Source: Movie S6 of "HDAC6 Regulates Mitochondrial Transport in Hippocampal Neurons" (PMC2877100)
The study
The authors apply inhibitors of histone deacetylases (HDACs), and drugs acting on related signalling, to cultured hippocampal neurons (rat, according to the methods for mitochondrial isolation) and follow mitochondria in live axons by time-lapse fluorescence microscopy.

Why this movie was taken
It is the last of three one-hour recordings of a TSA experiment: before the drug, the first hour after it, and the second hour after it (this file). TSA (trichostatin A, 10 µM) is a nonspecific HDAC inhibitor. Mitochondria are labelled red with MitoTurboRFP, delivered by lentivirus; nothing else is labelled. Single panel, widefield fluorescence, 63x oil objective, a segment of axon in the field. One frame every 10 s, for about one hour; the printed clock (hours:minutes:seconds) restarts at zero for this recording and runs to 00:59:49, so it does not show time since drug addition. No scale bar is visible.

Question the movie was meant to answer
How do mitochondria in the axon behave during the second hour after TSA is added: do they move, how many, and how?

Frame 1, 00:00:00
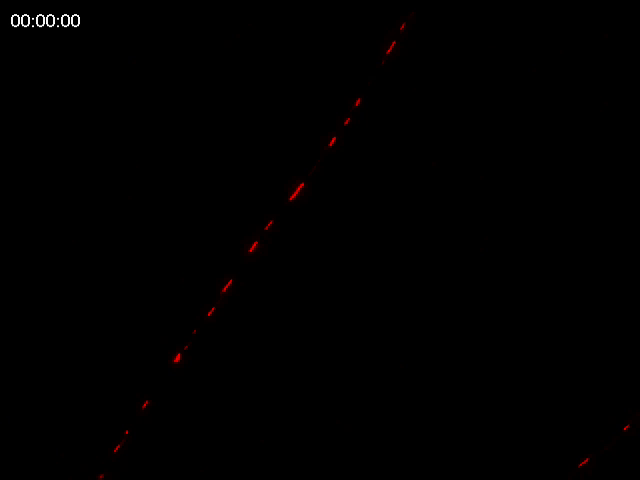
The mitochondria of a hippocampal axon sit in single file along a process too thin for a network, and because only MitoTurboRFP is labelled, they alone trace its path. In other work, kinesin-1, coupled through Miro and TRAK (Milton), carries axonal mitochondria outward along microtubules, and dynein carries them back. Most are parked at any moment, some held by anchors such as syntaphilin, where they supply ATP and buffer calcium locally; a minority move, often with pauses and reversals.

TSA has already acted for about an hour. Blocking HDACs could alter gene expression, or, if HDAC6 is inhibited, raise acetylation of tubulin and other cytoplasmic proteins, which elsewhere has been linked to better motor recruitment. The test is whether the moving fraction, direction or speed shifts relative to the earlier recordings.

At the start of this hour the axon holds roughly 17 separate mitochondria, mostly short rods aligned with its axis, plus a few dots and one longer rod near the middle; two more lie in a second process. They are spread along the axon without gross clumping or swelling, so the drug has not visibly wrecked their distribution. One frame cannot separate docked from travelling organelles, and the direction of the soma is unknown.

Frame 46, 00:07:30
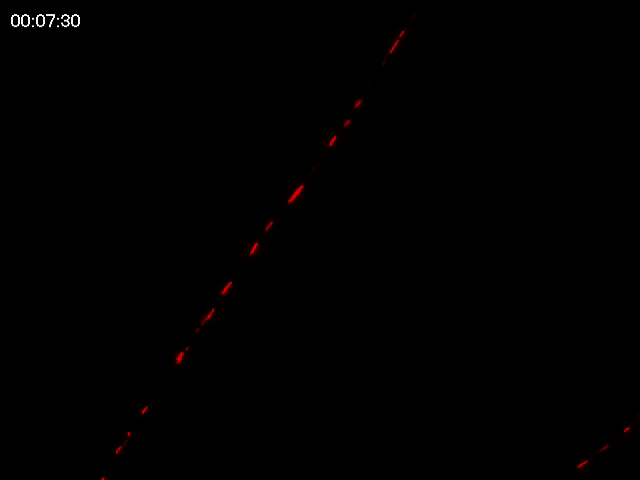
Most of this axon's mitochondria stay parked, presumably docked or without engaged motors, while a short one runs down past them. It enters at the upper end at about 4:50, lies just above the long central rod at 6:18, and by 7:30 overlaps a rod farther down, just above the fainter dots. It appears one step lower in nearly every frame, so this is one organelle: it covers about eight central-rod lengths in 72 s without a visible stop, a pace and persistence that fit motor-driven transport and not diffusion. Its direction cannot be called anterograde or retrograde.

In the second process a third mitochondrion enters from the field edge at about 6:48, passes the upper resident and lies between the two residents by 7:30, so transport there is active too. Near the top of the main axon, a small mitochondrion creeps up to its larger neighbour, but contact is no proof of fusion.

After an hour in TSA, motors can therefore still move mitochondria, but whether TSA raised the mobile fraction needs the earlier recordings.

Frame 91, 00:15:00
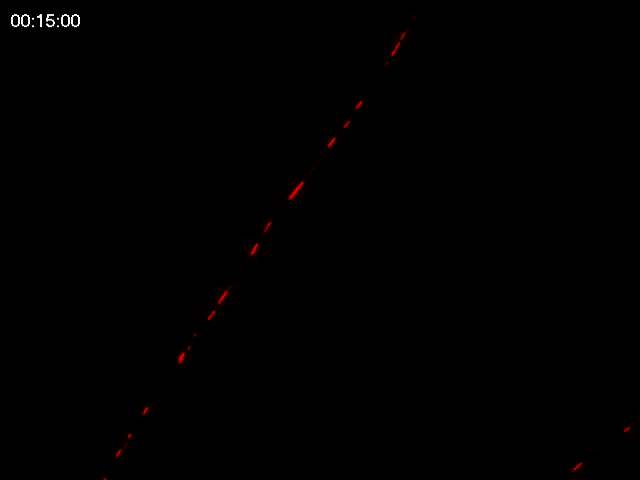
The two travelling mitochondria run on and leave the field while the residents stay behind, so both were in continuous motor-driven runs at 7:30. In the main axon the runner passes the lowest residents and reaches the lower end of the field at about 8:30, having crossed the whole visible segment in about 3.7 minutes, roughly seven central-rod lengths per minute. The one in the second process passes the lower resident and leaves at about 8:20. Neither resident it crossed grew or brightened, which argues against fusion.

A resident below the middle of the axon then creeps about half its length toward its lower neighbour, mostly between 8:38 and 11:18, and slows without touching it. In the second process, the lower resident inches away from the other. These shifts are far slower than the earlier run, probably brief motor pulls against an anchor, or slack in the axon.

Near the top, the small mitochondrion and its larger neighbour remain distinct, so their contact was not lasting fusion. No new long-distance traveller is evident, so parking still dominates in TSA.

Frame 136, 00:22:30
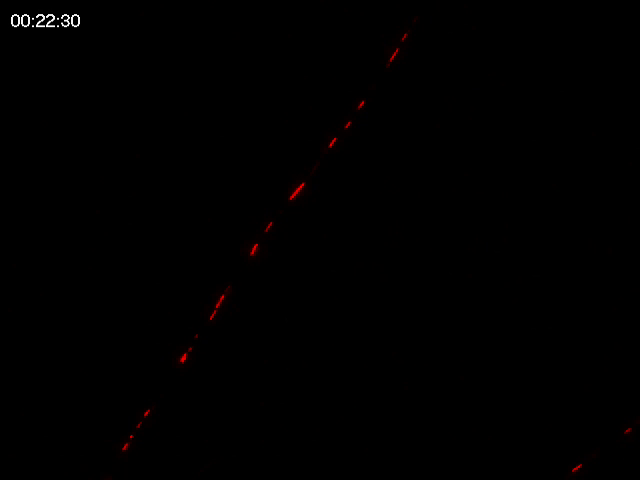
A second mitochondrion now runs the length of this axon, so long-range motor transport continues while the residents stay parked. It enters at the upper end at about 15:18, lies beside one of the upper rods at 16:18, overlaps the upper end of a rod below the middle of the axon at 17:30, and leaves at the lower end at about 18:50. It crosses the segment in about 3.5 minutes, in the same direction and at nearly the same pace as the first traveller, again without a visible stop, as expected if the same motor type drove both.

Residents make slower moves both ways. The rod below the middle closes on its lower neighbour, the lowest rod creeps up toward its dot, and the larger mitochondrion near the top separates from its small neighbour, confirming they had not fused. Opposite shifts along one axon argue against drift alone and suggest local motor pulls or slack.

A small newcomer enters from the lower end of the field at about 21:50 and by 22:30 sits among the lowest residents, having moved opposite to the two runners.

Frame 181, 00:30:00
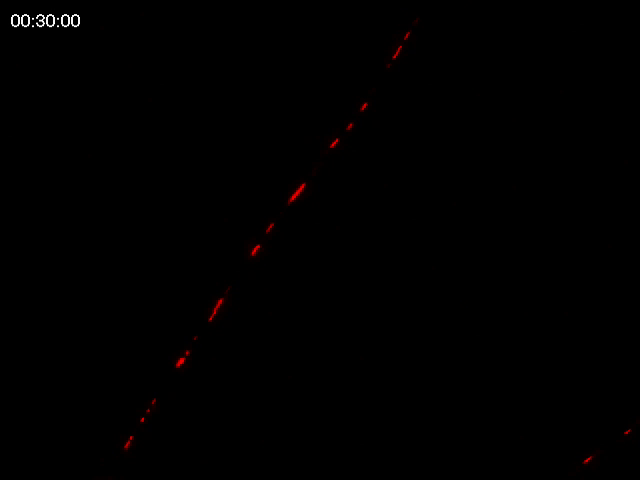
At least two mitochondria now climb this axon, opposite to the two earlier runners, so the axon carries traffic both ways in TSA. The first is the newcomer among the lowest residents. It passes its resident neighbour before 25:00 and lies against the bright mitochondrion above by 26:18, covering about one central-rod length per minute. By 27:00 the two can no longer be told apart, so it has either slipped behind the bright mitochondrion or joined it.

A second climber enters from below at about 25:20 and stops beside the same resident from about 26:00. A body leaves the upper side of that resident at about 27:20, with a small trailing piece, and the resident is left as two small bodies. Fission or an exchange of material could explain this. The departing body passes the bright mitochondrion by 28:20, pauses above the two rods until 29:18, and reaches the lower end of the central rod by 30:00. Another small body enters from below at about 28:20 and appears to halt among the lowest residents, making three there.

In the second process, the lower resident moves about a body length toward its partner after 26:18, mostly in one step near 27:00, reversing its earlier drift. Near the top, the neighbours touch again, then part. The two rods below the middle now look continuous, but contact and fusion cannot be told apart.

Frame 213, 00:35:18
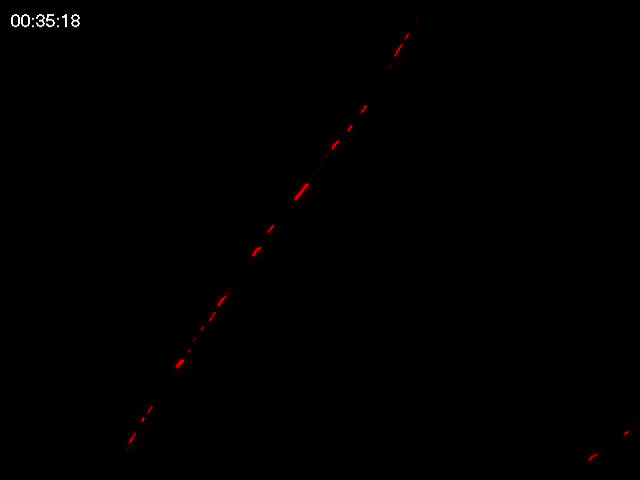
The climbing mitochondrion that had reached the central rod is carried on up the axon and out of the field while the residents stay parked. It lies just above the central rod at 30:28, against an upper resident at 30:48, halts below the topmost group from about 32:18 to 33:00, and leaves at the upper end at about 34:10. Including that halt it averages nearly three central-rod lengths per minute, well below the downward runners, although it covers about two lengths in the 20 s after 30:28. Its lower average therefore comes largely from pausing. A fainter body follows the same way, from above the two rods at 30:28 to just below the central rod at 31:38, which adds to the case for two-way traffic under TSA.

The two rods below the middle part after 33:30, so their union was not lasting; simple contact is likelier than fusion followed by fission. By 34:30 a small fragment sits just below the lower rod. Extra material had slid slowly down along the rods before it came free, so it may be a piece of the upper rod or a small body that passed over both.

Among the lowest residents, the upper two of three small bodies now look like one short rod, and the lowest rod creeps toward them. In the second process the lower resident approaches its partner after 33:30, as if motors pull against an anchor.

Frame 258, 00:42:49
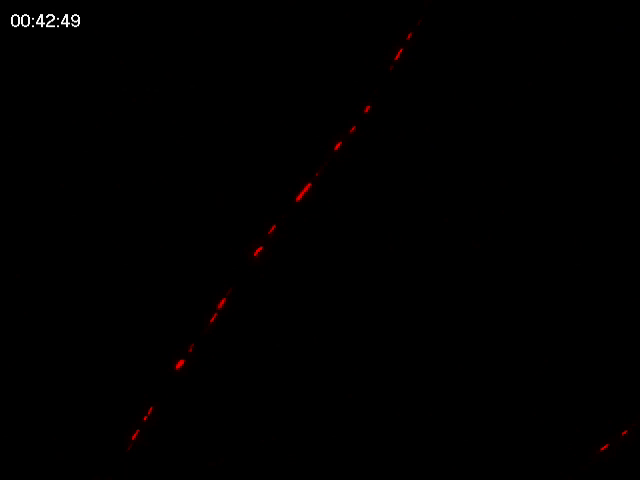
Small mitochondrial fragments gather next to the bright resident in the lower half of this axon, a slow local rearrangement rather than long-range transport. Three separate fragments lie between it and the rods above until 37:49, two by 39:01, and the remaining material touches the bright mitochondrion at 41:39. By 42:49 one faint, elongated fragment stands clear of it again, so that contact did not last. The fragments may have fused with each other, or with the bright mitochondrion in part, but overlap in so thin a process looks the same.

In the second process, the lower resident creeps on by about a body length toward its nearly stationary partner, mostly after 37:49, and is still short of it at 42:49. It gains only about a tenth of a central-rod length per minute, far slower than the travellers, so it is probably pulled against an anchor rather than making a free motor run. The two mitochondria near the top touch and part once more by 39:01, and the lowest rod edges up toward its dot.

No new long-distance traveller is evident, so under TSA such runs remain intermittent and most mitochondria stay parked.

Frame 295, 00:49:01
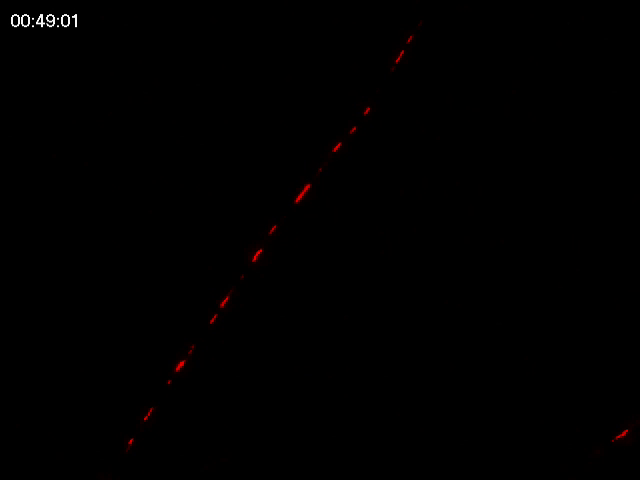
A small mitochondrion runs up the lower half of this axon past parked neighbours, adding to the case that TSA-treated axons still carry upward traffic. Between 43:49 and 44:49 the lowest rod shortens at its upper end and a fragment appears below the bright resident, so the traveller may have pinched off it by fission, or merely lain against it. It emerges above the bright mitochondrion by 45:30, lingers there until about 46:30, crosses the next two rods, and reaches the following rod at about 48:20, where it stalls. It covers roughly two central-rod lengths per minute.

A second, fainter climber follows faster: it enters below the lowest rod at 47:30, appears above the bright mitochondrion at about 48:20 and above the next two rods by 49:01.

In the second process, the lower resident reaches its partner by 47:01. They still form one continuous body at 49:01, which could be fusion, but end-to-end contact looks the same. Another small mitochondrion then enters there from the lower side at about 48:20 and reaches the pair by 49:01, in the opposite direction to the early traveller in that process.

The bright mitochondrion lengthens downward and sheds a small fragment below it by 48:30; fission would explain this, though material left by a passing organelle could too. Most other residents stay parked.

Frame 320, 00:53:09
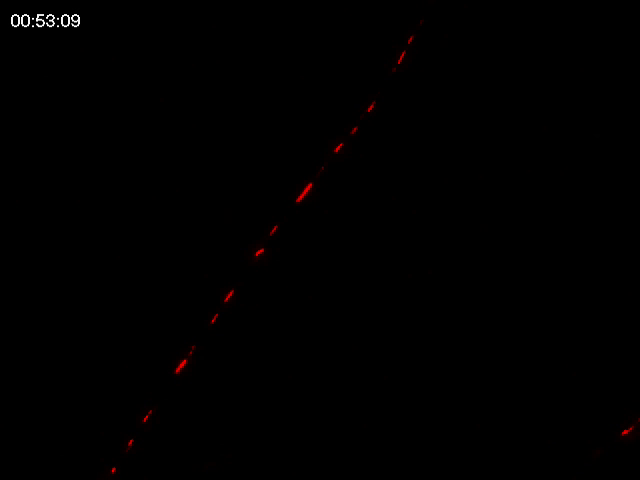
Two climbers now share the upper half of this axon, and the fainter, faster one overtakes the slower. The slow traveller stays at its stall until about 50:10, moves up past the next small resident by 51:09, and halts just below the central rod from about 51:20. By about 52:30 it can no longer be told apart from that rod. The fainter one appears ahead of it at 50:39, passes the central rod by 51:39, lies against the upper rod from about 52:00 to 53:00, making that rod look longer, and has moved on to the next resident by 53:09. Same-direction traffic at different speeds in one axon fits organelles that differ in how often their motors pause. The rod where the slow traveller had stalled is left slightly shorter, so it may have exchanged material, though rotation or overlap is possible.

The fragment below the bright mitochondrion moves the opposite way. As it nears the next resident, a piece leaves that resident's upper end at about 50:29; the two meet, and by 51:39 one has run up to the bright mitochondrion and the other has joined the resident. A newcomer enters from the axon's lower end near 51:01, then stalls. Bidirectional movement thus persists late in this TSA hour.

In the second process, the joined pair shifts slowly toward the field edge and is slightly more compact, which could reflect overlap or fusion. Most other residents stay parked.

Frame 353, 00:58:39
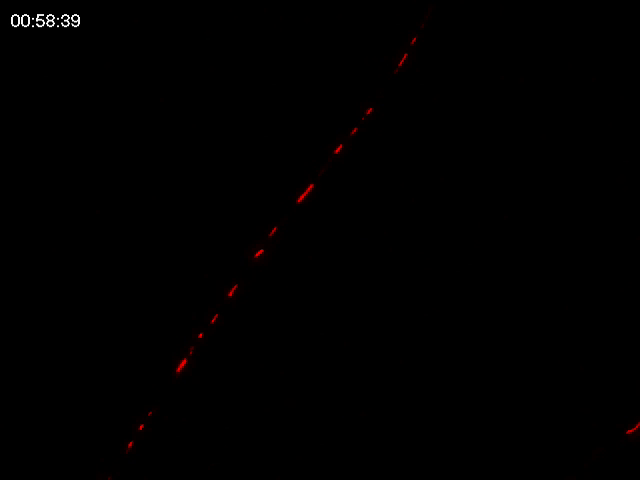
Three mitochondria climb this axon under probable motor power, and two of them leave at its upper end. The faint fast climber exits at about 54:20. The slow traveller comes out of the upper end of the central rod at about 54:20, runs past the upper residents at about two and a half central-rod lengths per minute, is clear of them by 56:40, and leaves past the topmost group at about 58:10. It comes away compact and the central rod keeps its length, so bypass or transient contact fits better than lasting fusion.

The newcomer that had stalled at the lower end gives the clearest run in the lower half. It overlaps the lowest remaining resident at 54:01 and the next one at 55:01, emerges as a compact body above it by 56:01, slows there until about 56:50, lies against the upper end of the bright mitochondrion at 57:39 and stands free above it by 58:39. It averages a little over one central-rod length per minute. Because it too emerges compact and leaves the bright mitochondrion about its former size, bypass again fits, though brief content exchange would be invisible here.

The lower of the two rods below the middle stays put while the upper one creeps away from it. Among the lowest residents, one body slips downward from its faint companion. A small faint body creeps up from the upper rods to the resident above. Most others remain parked.

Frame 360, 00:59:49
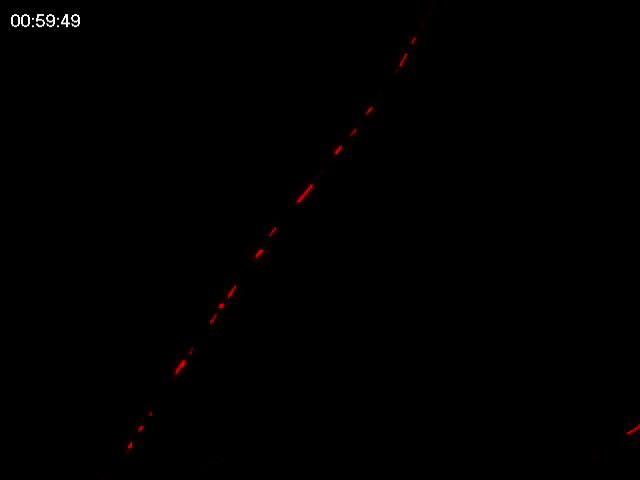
The slow traveller pauses and then runs again, as expected when a mitochondrion's motors disengage and re-engage. It barely moves above the bright mitochondrion until about 59:01, nudges upward by 59:19, then crosses the lower of the two rods below the middle, lying on its lower end at 59:31, its upper end at 59:39 and free above it by 59:49. That final run covers more than one central-rod length in 30 s, over twice its earlier average, so its slow pace partly reflects pauses. It emerges as compact as it went in, and the rod keeps its size and place, so bypass again fits better than lasting fusion.

Most other residents stay parked, and the second process is unchanged. After this second hour in TSA, the axon still supports intermittent traffic, probably in both directions, with a few movers among many stationary mitochondria. Whether TSA raised that traffic can only be judged against the earlier recordings.

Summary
Axonal mitochondria supply ATP and buffer calcium locally. In other work, kinesin-1 and dynein move them along microtubules, while anchors such as syntaphilin hold many in place. This axon began the hour with roughly 17 mitochondria in single file. Most stayed parked, and the central rod and many neighbours are still near their starting sites at 59:49.

A few small mitochondria travelled among them. Two ran down the whole visible segment (4:50–8:30 and 15:18–18:50). Four made long climbs: one crossed the field with pauses (25:20–34:10), a slow one went from the lowest residents to the upper end (about 44:20–58:10), a fainter one overtook it (47:30–54:20), and the last was still climbing at the end (51:01–59:49). A newcomer crept up to the bright mitochondrion (21:50–27:00), and a fragment moved slowly down from it (48:30–51:39).

Residents made short shifts both ways, probably from motor pulls against anchors or from slack in the axon. Neighbours repeatedly touched and parted. In the second process, two small mitochondria passed in opposite directions, and the lower resident reversed, advanced and joined its partner by 47:01. No gross clumping or swelling appeared.

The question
Largely answered for this axon. Mitochondria do move during the second hour after TSA: about six long-distance travellers, two down and four up, with several slower local movers, while most residents stay parked. Movement is intermittent and bidirectional. The clearest evidence is 4:50–8:30 and 15:18–18:50 for unbroken downward runs, and 25:20–34:10 and 44:20–58:10 for climbs with pauses; 0:00 against 59:49 shows the persistent residents. Identities are uncertain where travellers overlap residents. The soma's position is unknown, so anterograde and retrograde cannot be assigned.

The two earlier recordings appear to show the same stretch of axon. Before TSA about three long-distance travellers appear, one only in the last minutes; in the first hour after TSA about five. Crossings of resident-free gaps rise in the same order, from one to four per gap to four to five, then five to eight. This fits increased traffic after TSA, but it is one axon without a vehicle control, and time in culture or imaging could contribute. Nothing here shows which HDAC or motor is responsible.

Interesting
Downward runners covered about seven central-rod lengths per minute without a visible stop, whereas climbers averaged about one to four because they paused. Between pauses the first long climber reached five or more. More frequent pausing upward, rather than a slower motor, could explain most of the difference. Confidence is moderate for the pausing and low for any rule, with so few events; a downward mover before TSA also paused. Recordings in microfluidic chambers that fix polarity, plus kinesin-1 or dynein inhibition, would test it.

Several climbers paused against residents, notably at 26:00–27:20 and 48:20–50:10, but some also paused in gaps, such as between the lowest residents and the bright mitochondrion. They may pause at shared sites such as boutons. Confidence is low, because residents are closely spaced. Mapping pauses against synaptophysin and syntaphilin, and repeating after syntaphilin loss, would test it.

The pair in the second process joined by 47:01 and still looks like one body at 59:49, unlike the brief contacts elsewhere. Fusion is possible, but overlap looks the same and the body touches the field edge. Confidence is low to moderate. Photoactivating matrix GFP in one partner would show content mixing; OPA1 or mitofusin loss should block it.

